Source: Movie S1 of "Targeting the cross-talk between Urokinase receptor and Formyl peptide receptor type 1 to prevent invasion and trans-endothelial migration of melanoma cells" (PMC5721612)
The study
The authors work with human melanoma cell lines in culture and ask what part the urokinase receptor (uPAR) and the formyl peptide receptor type 1 (FPR1) play in cell migration, invasion of matrix and crossing of endothelial cell layers.

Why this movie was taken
It is one of a pair of scratch-wound movies comparing two melanoma lines, A375 (this movie) and M14 (Movie S2), chosen because they differ in uPAR level. Confluent A375 cells in a 24-well plate were scratched with a sterile pipette tip and kept in growth medium, with no inhibitor mentioned, at 37 °C and 5% CO2 on a Zeiss inverted microscope with a motorized stage. A single greyscale transmitted-light field including the scratch is shown; there is no fluorescent marker. The caption says one image every 30 min for 24 h, but the file has about 40 frames, so the exact time covered is unsure. No clock or scale bar is printed; the matching figure gives an original magnification of 50×.

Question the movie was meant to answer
How do A375 cells at the edges of the scratch behave over time, and does the width of the cell-free area change, and at what rate?

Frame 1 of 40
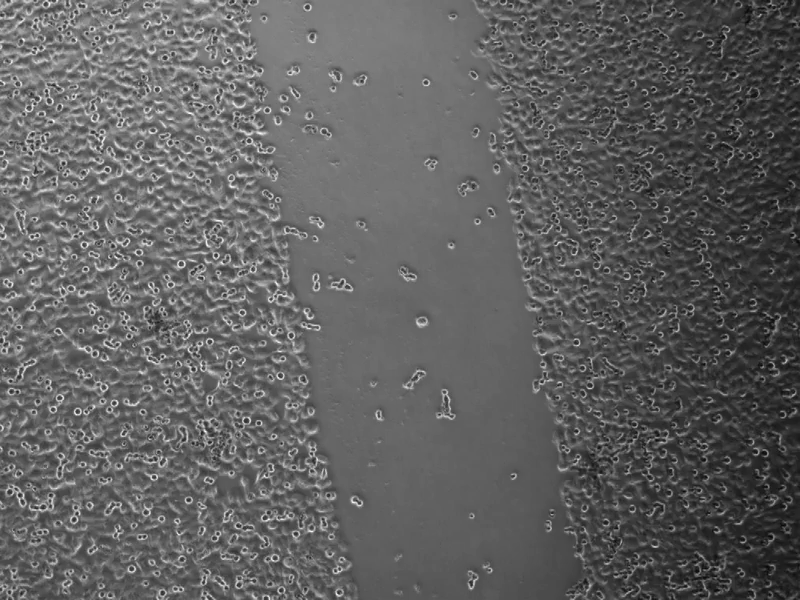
A375 melanoma cells form two dense sheets here, facing each other across a strip from which the pipette tip has just removed their neighbours. A wounded sheet of such cells can refill the space by crawling. Rac-driven actin polymerisation pushes out lamellipodia at the free edge, integrins grip the substrate, and myosin pulls the rear forward; division can add cells behind. In other work, uPAR focuses urokinase activity at the cell surface and, lacking a cytoplasmic domain, signals through partners such as integrins and FPR1, which promote motility. This untreated movie measures how A375 cells advance, for comparison with M14; alone, it cannot assign the behaviour to uPAR or separate migration from proliferation.

The system is at its starting point. The gap is open along its length, roughly a quarter to a third of the field wide, and its margins are abrupt, with no broad lamellipodia resolvable at this magnification. The sheets are crowded, with only small bare patches in the close-up. Many rounded, phase-bright cells sit singly, in pairs or in short chains on them; some are probably mitotic, others loosely attached or dying. The few cells and clumps in the gap were probably dislodged or left behind by the scratch, and some may yet reattach.

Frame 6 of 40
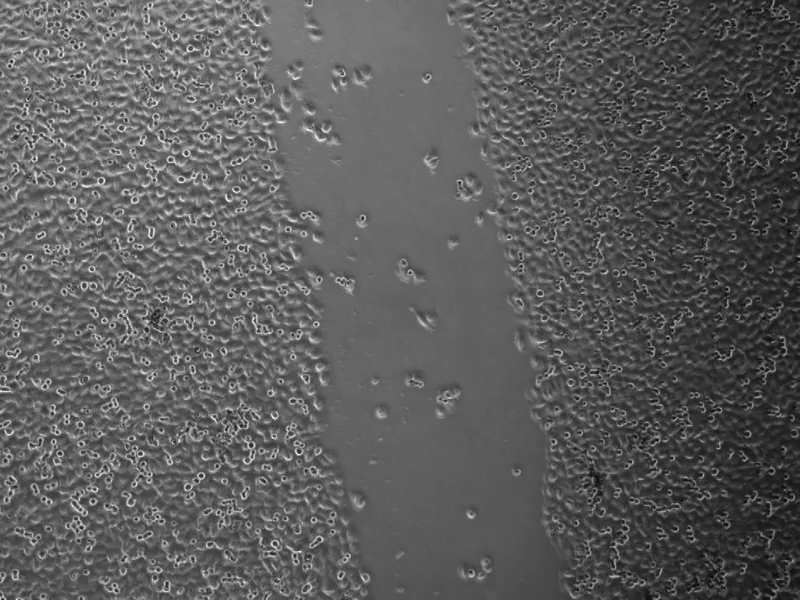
The A375 sheets have begun to close the wound: both margins have moved inward by similar amounts, narrowing the gap by roughly 15% along its length, gradually rather than in one jump. The edge cells advance as nearly continuous fronts, with a few cells protruding and no wholesale scattering. This fits crawling and spreading into free space, probably through actin-driven protrusion and integrin adhesion, although lamellipodia are not resolved. If the interval is 30 min, this is about 2.5 h, so division probably contributes little so far.

Many stranded cells in the gap are alive and re-adhering, as the first note suggested. Rounded cells and chains have flattened into spread clusters. One mid-gap rounded body spreads and resolves into two adjoining cells, one of them spindle-shaped, so it was probably a touching pair or a cell just finishing division. A few others remain round. These cells could later act as islands that help bridge the gap. Within the sheet, cells have also covered the small bare patches, so spreading is not confined to the wound margin. Many rounded cells still sit on top, shifting position.

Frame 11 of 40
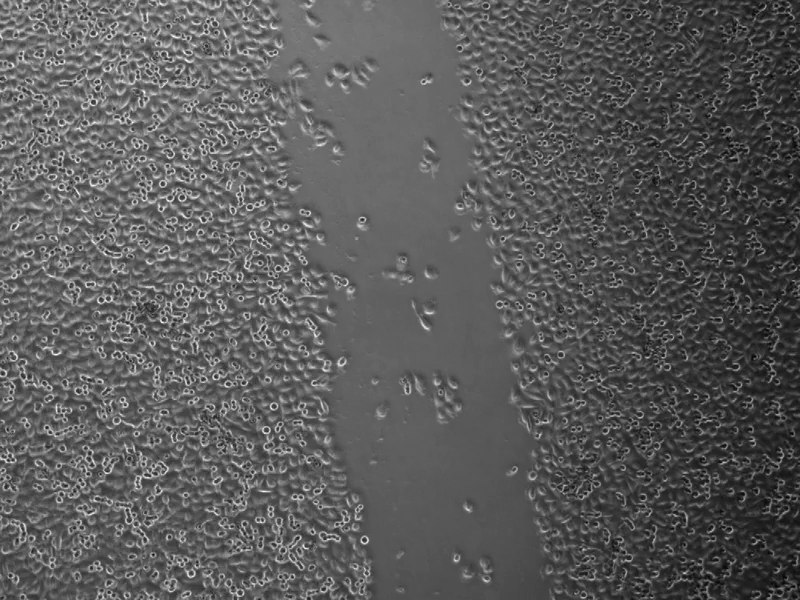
The A375 sheets continue to advance into the wound, and the gap loses a further tenth or so of its starting width, leaving it about a quarter narrower than at the start. The change is gradual and perhaps a little slower than over the first interval, when initial cell spreading may have added to the movement. Over the middle and lower wound, the right-hand front gains more ground than the left. The fronts remain mostly cohesive but ragged, with individual cells projecting ahead, which fits crawling by edge cells that probably keep loose contact with followers.

Behind the fronts, the sheets are becoming more crowded on top: rounded, phase-bright cells rise by roughly a third on the left sheet and increase on the right as well. Division in a sheet with little free substrate would produce this, and so would loosening of overcrowded or dying cells; the movie does not separate them.

The stranded cells are now clearly motile. Compact clumps in mid-gap loosen into separate flattened or elongated cells, and the spindle-shaped cell lengthens, so these cells move without a sheet behind them. Division may add to their number, but I cannot follow one clearly. A clump near the right margin is being absorbed by the approaching front, so islands are starting to contribute to closure. A few cells remain round and have barely moved.

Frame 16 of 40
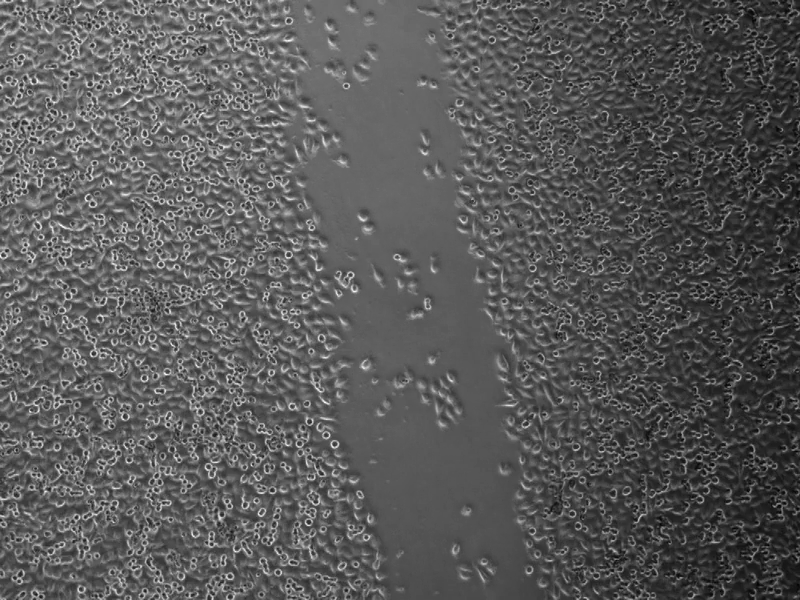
The A375 sheets keep closing the wound at a fairly steady pace. The gap loses roughly another 10–15% of its starting width, leaving it a little over a third narrower than at the start, so the slowing suggested in the last note is not sustained. Both fronts now contribute about equally. The edge cells form a looser, ragged band than the packed sheet behind, several of them elongated or protruding into the gap. This fits edge cells crawling forward and drawing followers apart, although protrusions and adhesions are not resolved. On the sheets, rounded cells continue to accumulate, though less steeply than before.

Division now clearly adds cells to the gap. The spindle-shaped mid-gap cell retracts, rounds into a bright sphere and becomes a doublet by the next frame; its neighbour rounds and does the same one frame later. Mitotic rounding followed by cytokinesis explains both, and such near-synchrony would fit sister cells, as these two may be. Elsewhere, a rounded cell riding on a flat one, nearer the left front, flattens beside its partner, which is re-spreading rather than division. A small body near the upper right margin also opens into two cells, either a loosening pair or a division. Clumps keep loosening, so cell number in the gap reflects both division and dispersal. The islands have not yet bridged the two sheets.

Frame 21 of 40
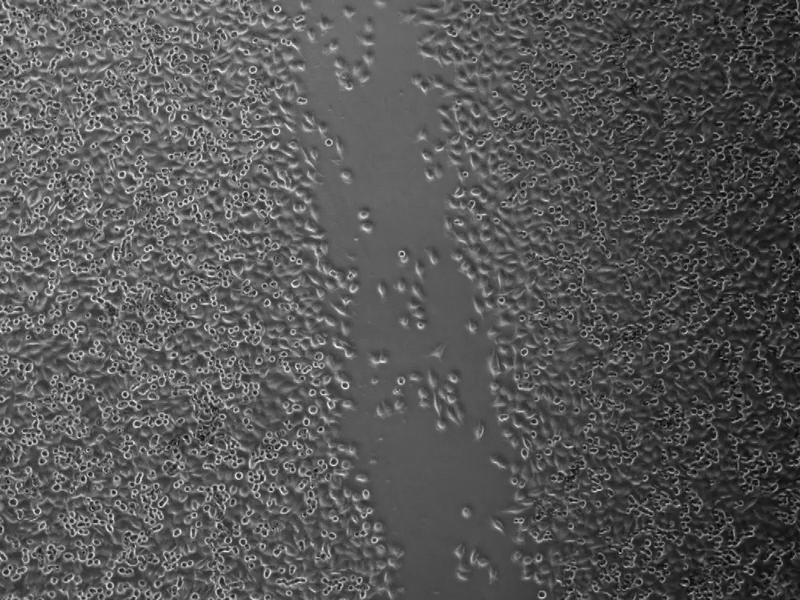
The A375 sheets keep advancing, and the gap loses about another 15% of its remaining width, leaving it roughly 45–50% narrower than at the start. Both fronts move in small steps with no clear pause. More edge cells are elongated and ahead of their neighbours, especially along the lower right margin, which fits individual crawling with loose contacts more than a tightly joined sheet.

Division is clear both in the gap and at the front. One round cell left of centre becomes a bright doublet, then a flattened pair, as expected for mitotic rounding, cytokinesis and re-spreading. In the upper gap, two touching cells round up one frame apart and each becomes a doublet; each doublet then flattens into a single compact body, so its daughters probably stay tightly apposed. On the right margin an edge cell also rounds, becomes a doublet and re-spreads as two cells, so the fronts gain some cells by division as well as by crawling. Other islands stretch and disperse, and the left front reaches a bright cluster beside it. Islands thus supply both motile cells and offspring, but no bridge has formed.

Behind the fronts the sheets stay crowded. The number of rounded cells on top has levelled off after its earlier rise, and they mainly shift and regroup, so I cannot measure division's share of closure.

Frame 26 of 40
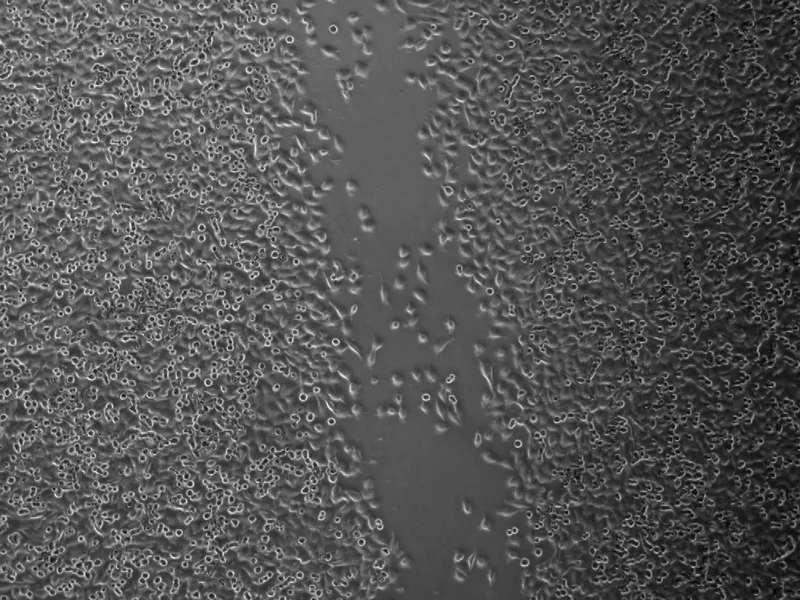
The A375 sheets are still closing the wound, but the advance has begun to slow: the gap loses roughly another 10% of its remaining width, about half the loss of the previous interval, and is now a little under half as wide as at the start. Both margins still gain ground, unevenly along their length. Edge cells remain loosely packed, many elongated or separated from their followers, and they still move, but less of their movement carries them inward. This continues to fit individual crawling with loose contacts. Crowding pressure from behind may also be easing as the margins spread out, although nothing here measures it.

Among the islands, the tight mid-gap group of elongated cells spaces out, and two of its members round up and become bright doublets one frame apart, probably divisions. On the right margin another cell rounds up, stays bright and becomes a doublet. Higher in the gap, a cell that had long stayed round on a flat neighbour finally flattens beside it, which is re-spreading rather than division. Elongated cells now nearly connect the left front with the central islands, but bare substrate still separates the sheets. Round cells on the left sheet only regroup, so the interior offers no clear measure of proliferation.

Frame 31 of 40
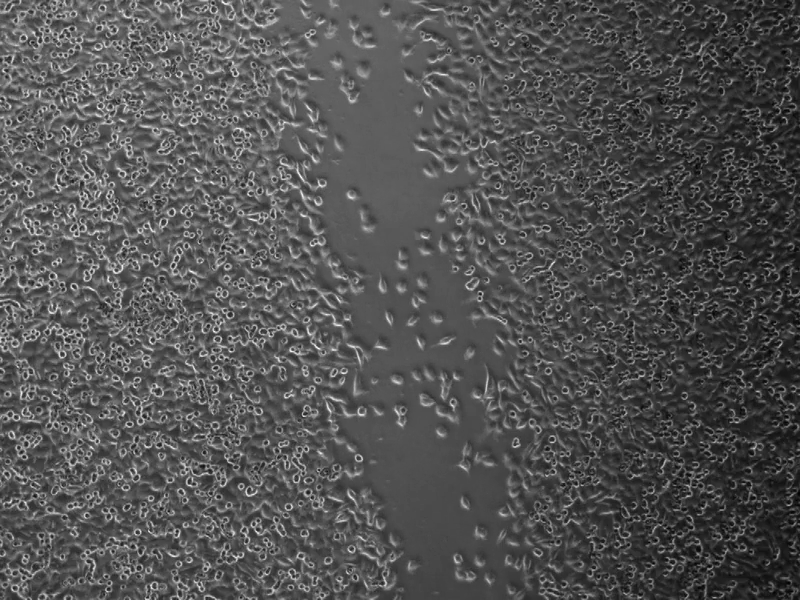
The A375 fronts slow further over this interval. The gap narrows by only a few per cent of its starting width, to a little over two-fifths, and in places the left margin holds or slips back slightly, so the slowing in the last note deepens. Edge cells keep changing shape and position: their inward drift falls by about a third, while their overall movement falls much less. Probably their crawling has become less directed as contacts loosen, with forward and sideways steps partly cancelling. Medium depletion is another possibility, although cells are still dividing; contact inhibition seems unlikely with so much substrate still free.

Local invasion continues: from the lower right front, a few cells move out ahead of the margin. Between the sheets, the central islands spread into a sparse band nearly linking both fronts, although bare substrate still separates its cells.

Division in the gap is frequent. A stranded cell at lower right becomes a bright doublet, then flattens, and two more members of the mid-gap group round up and become doublets two frames apart, while the earlier doublets there re-spread. Islands therefore add cells even while the margins barely advance. The sheet interior shows only regrouping of rounded cells.

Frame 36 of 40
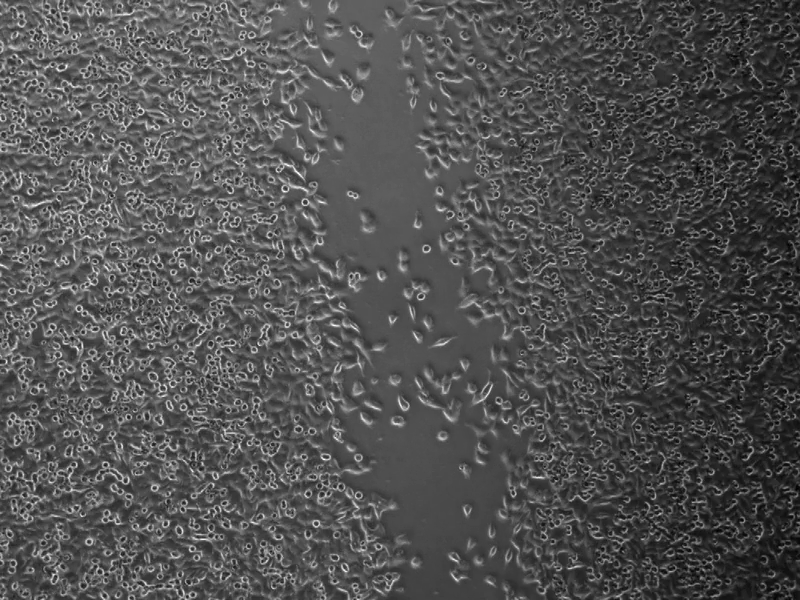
The A375 fronts remain slow. The gap narrows by only about 5% at most, close to the wander of its ragged margins, so it stays a little over two-fifths of its starting width and the slowdown in the last notes was not a brief pause. Edge cells still change shape and place: some on the lower left push out locally, while the upper left margin loosens with little net gain. Their inward drift falls again while their overall movement barely changes. This supports motility that is active but poorly directed, though depleted medium or less crowding pressure from behind remain possible.

Division in the gap is clear again. A lone cell in the upper gap rounds up, stays bright, then becomes a doublet, as expected for mitosis and cytokinesis. Other bright, round cells among the islands may also be entering division. The central islands elongate and rearrange near both fronts, making the gap more populated there without forming a continuous bridge. Rounded cells on the left sheet only regroup, so this interval gives no measure of proliferation behind the fronts.

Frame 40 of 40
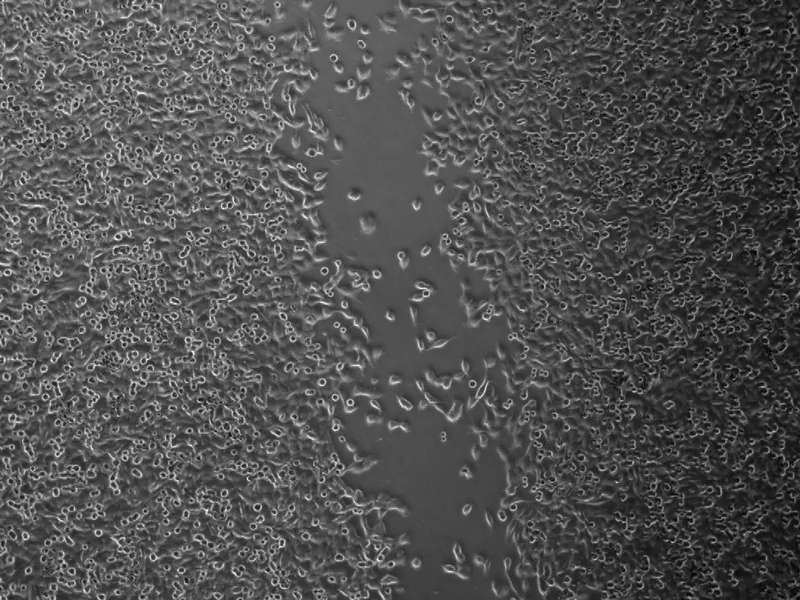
The A375 sheets end the movie with the wound still open: both fronts barely advance over this shorter interval, and the gap ends at roughly 40% of its starting width. Edge cells still reshape and reposition, and near the top scattered cells from both sides come closer together, so motility continues with little net gain. Poorly directed crawling remains the likeliest reading, but depleted medium or weaker pressure from behind cannot be excluded.

Division continues among the stranded cells. A round cell below the central islands stays bright, then becomes a doublet, and another beside the right-hand side of the upper gap does the same, as expected for mitosis and cytokinesis. The earlier doublet in the upper gap contracts into one compact body, and the older group beside it, which had already passed through two divisions, flattens into one broad body without visible boundaries between cells. Their daughters probably stay closely apposed as they re-spread; incomplete cytokinesis could look the same, so not every doublet need yield two free cells. The islands still form no continuous bridge.

Overall, A375 closes somewhat more than half of the gap, steadily at first and then ever more slowly. Without M14 or perturbation, this rate cannot be attributed to uPAR or FPR1, nor separated from proliferation.

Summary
A scratched A375 sheet refills space as edge cells crawl over free substrate. Elsewhere, such crawling depends on actin-driven protrusion, integrin adhesion and myosin contraction, none resolved here. Assuming 30 min per frame, both fronts advanced from the start, leaving the gap about a quarter narrower at frame 11 (5 h) and 45–50% narrower at frame 21 (10 h). The advance then tapered: the gap was a little under half its starting width at frame 26 (12.5 h) and about 40% at frame 40 (19.5 h), although edge cells kept changing shape and position. The initially compact margins became loose bands of elongated cells, consistent with individual crawling and weak contacts; in other work E-cadherin is almost undetectable in A375 (PMC10814891). Behind the fronts, rounded cells on the sheets increased by more than half up to about frame 16, then levelled off. Meanwhile, stranded cells re-adhered, dispersed and repeatedly divided, populating the gap without forming a continuous bridge. A few edge cells also divided. Migration probably dominated early closure, but division's share could not be measured.

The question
A375 edge cells advance from both sides, become elongated and loosely spaced, and keep moving after net advance slows. The cell-free gap narrows by somewhat more than half but does not close. From frames 1 to 21 it loses about 2.4% of its starting width per frame, or nearly 5% per hour if frames are 30 min apart; this falls to about 1% per frame over frames 21–26 and about 0.5% per frame thereafter. The movie answers clearly that the gap narrows and how its margins behave, but only partly at what rate, because timing is unsure, there is no scale bar and late margins are ragged. In the companion M14 movie, with a similar starting gap, about three-quarters of the bare area remains after the same number of frames, against about a third here, so A375 closes faster; this still does not test uPAR or FPR1. In other work, front position alone over such short times could not separate motility from proliferation (PMC4208362).

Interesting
First, the fronts slow with ample space remaining, gradually from about frame 21. I am fairly sure of the slowing, but not its cause. Inward drift of edge cells falls far more than their overall movement, which favours lost directional bias, and continued division weakens but does not exclude medium depletion; reduced crowding pressure is also possible. The paper's diluent-treated A375 movie starts from a wider gap and keeps closing until little bare area is left, so the slowing is not a fixed property of the line. Tracking persistence, refreshing medium late and varying initial density would separate these.

Second, stranded cells survive, disperse and divide without a sheet behind them (frames 11–40). Survival and motility are clear, and many go from round cell to doublet within one or two frames, often near-synchronously with a neighbour, as sisters might. Some doublets later flatten into a single body, so they may stay joined or fail to separate. This could reflect little need for neighbour support. Nuclear-labelled lineage tracking, with and without a division blocker, would measure their contribution; washing debris away would test whether islands affect closure.

Third, the margins loosen from compact edges into bands of elongated cells (compare frames 1, 21 and 40). The loosening is clear; a shift toward more individual migration is probable. It could mean weakened contacts or simple dilution as cells spread. Higher-magnification imaging of cadherins and actin, plus neighbour-exchange tracking, would distinguish them.

